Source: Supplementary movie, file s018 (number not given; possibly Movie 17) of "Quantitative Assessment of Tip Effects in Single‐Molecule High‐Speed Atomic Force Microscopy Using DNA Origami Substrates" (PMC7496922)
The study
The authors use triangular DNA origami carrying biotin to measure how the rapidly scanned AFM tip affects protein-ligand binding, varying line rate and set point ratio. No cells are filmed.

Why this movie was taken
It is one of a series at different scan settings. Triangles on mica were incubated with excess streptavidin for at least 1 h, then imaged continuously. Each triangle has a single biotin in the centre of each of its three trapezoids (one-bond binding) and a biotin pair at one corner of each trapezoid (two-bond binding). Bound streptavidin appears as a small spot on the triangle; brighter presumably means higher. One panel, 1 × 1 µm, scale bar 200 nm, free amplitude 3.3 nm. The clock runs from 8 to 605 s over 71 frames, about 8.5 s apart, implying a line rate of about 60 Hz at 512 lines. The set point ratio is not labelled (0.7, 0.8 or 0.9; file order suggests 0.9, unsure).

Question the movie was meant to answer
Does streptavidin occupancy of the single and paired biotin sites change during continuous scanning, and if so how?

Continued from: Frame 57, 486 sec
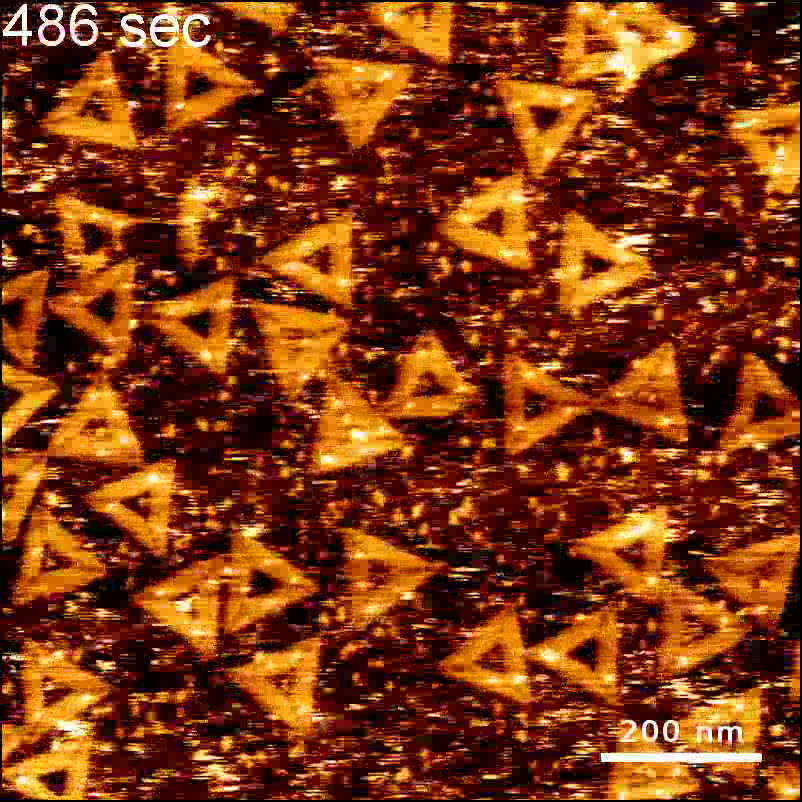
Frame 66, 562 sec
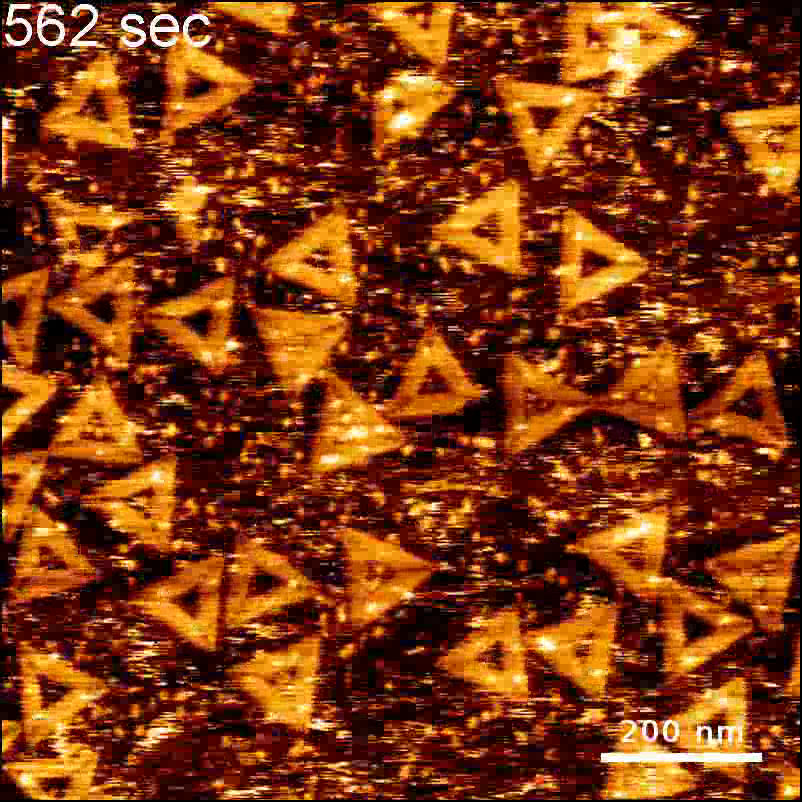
A DNA triangle near the top of the field is caught losing its shape. It is whole through 537 sec. At 554 sec its lower corner still lies in its old place while a raised, ragged mass sits above and to the right. By 562 sec the old site is bare and a compact, taller body lies about 60 nm to the right. The triangle probably broke loose partway through the 554 sec scan, under tip force, and folded so that its trapezoids now stack; a tear is possible. The earlier collapse reopened within a scan, so this one may too, and its biotin sites should be left out for now.

The central triangle rocks by roughly 15-20° around 511-537 sec and returns to corner-up, while its upper-right neighbour settles with a flat right side. The triangle at the right edge turns a further 20° or so by 520 sec and then holds, with a corner near its left neighbour. The lower-left pair keeps most of its seam open, again fitting weak edge contact, though a raised spot sits across the upper end in several scans.

Spots persist on many triangles, with no clear net streptavidin loss, while fixed dots on the mica rise past 100.

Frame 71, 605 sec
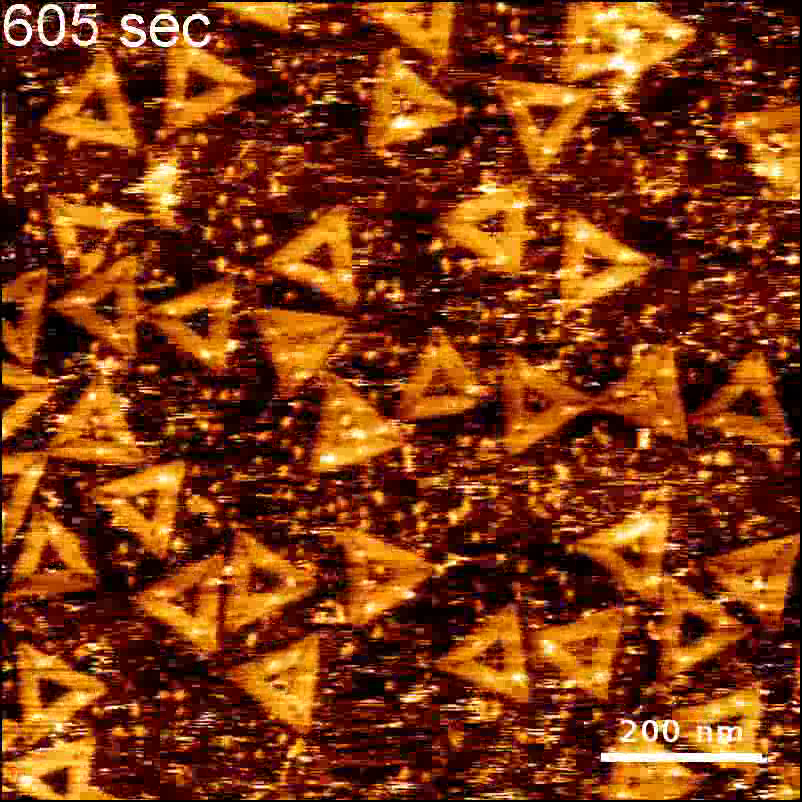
The DNA triangle that had folded up near the top of the field opens again: compact at 562 and 571 sec, part-open by 580, and three complete sides from 588 sec with a corner pointing right. This second collapse and recovery suggests that the trapezoids fold at flexible corner joins and spread back onto the mica without tearing, though replacement by another triangle is possible. Its streptavidins still cannot be compared across the gap.

A triangle above and right of the centre turns roughly 20° to nearly flat-topped by 588 sec, then back to a flat right side by 605 sec, so its mica contacts remain exchangeable. The small DNA piece balls up and slides about 40 nm.

The triangle below the centre still shows its lower-left corner streptavidin, and the flat-topped one toward the upper right keeps the spot at the right end of its top side: both are corner proteins. Central spots are scarcer than in the first minute. The mica now carries well over 100 fixed dots, and the openings of several triangles have filled while others stay clear. Ten minutes of scanning visibly loosens origami from mica more than streptavidin from paired biotins; one-bond losses at central sites are likely, partly masked by flicker and possible rebinding.

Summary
Each DNA origami triangle sits on mica, probably through many weak, exchangeable cation bridges, and holds streptavidin by one biotin bond at each central site or two at each corner pair. After the incubation many sites are filled. During scanning the origami's grip on mica fails far more visibly than biotin binding: triangles pivot by 15-40° from 17 s onward and rock between preferred poses. An adjoining pair parts by 127 s and later touches and separates repeatedly. Two triangles collapse into compact bodies (around 171-179 and 554-571 s) and appear whole again by 187 and 588 s, probably by folding and reopening, though replacement is possible. Clear central spots become fewer within about the first two minutes and then stay roughly level, while corner proteins mostly last to 605 s. From about 250 s, compact dots that hold their positions accumulate on the mica, and the openings of several triangles fill in.

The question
The movie gives a partial answer: occupancy falls early and does not collapse. Aligning 23 triangles and averaging scans separates the two site types. Clear spots go from about 40% of central sites at 42-76 s to about 20% at 85-127 s, and stay near 15-30% afterwards; corner sites go from about 50% to about 40% and stay there. Mirror-image positions with no biotin score about 12% falling to below 10%, and about 20% throughout, so these are not true occupancies. Of 17 bright corner spots at 42-59 s, 14 are still detected over the last minute and a half; of 11 bright central spots, 4 are. This is the direction two-bond binding predicts, and on other origami two-biotin sites also keep streptavidin longer during rinsing (PMC11475364). Flicker and pivoting weaken the reading: averaged over all central sites, mean spot height shows no lasting change relative to the mirror positions. Movie compression also smooths faint spots after the first minute. Without the set point or an unscanned area, the movie cannot show that tip force is the cause.

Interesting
First, triangles apparently fold up and reopen. This could mean that the corner joins act as hinges while the trapezoids stay intact. I am moderately sure of the shape change, less sure that the same molecule returns; it may also have turned over, hiding its proteins. Marking individual origami asymmetrically, and stiffening the corners with extra staples, would test it.

Second, fixed dots on the mica rise from about 5 around 60 s to more than 100 around 580 s, while streaks fade. The increase is clear. Two companion movies with longer scan intervals (about 13 and 10 s) end with fewer than 10 dots, and one with a shorter interval (about 7 s) with about 70, so faster scanning may promote them, but there is only one movie at each rate and the set points are unknown. Streptavidin sticking to mica, or protein released from origami, could produce them. Washing out free protein, or scanning origami without streptavidin, would help.

Third, the openings of some triangles fill to nearly the height of the DNA: below the centre by about 260 s, left of it by about 440 s, and several others by the end. Others stay open in the same scans, so tip wear is an unlikely cause. Lodged protein or DNA, or trapezoids creeping inward, could explain it; confidence in the cause is low. Height profiles, and origami scanned without streptavidin, would separate these.

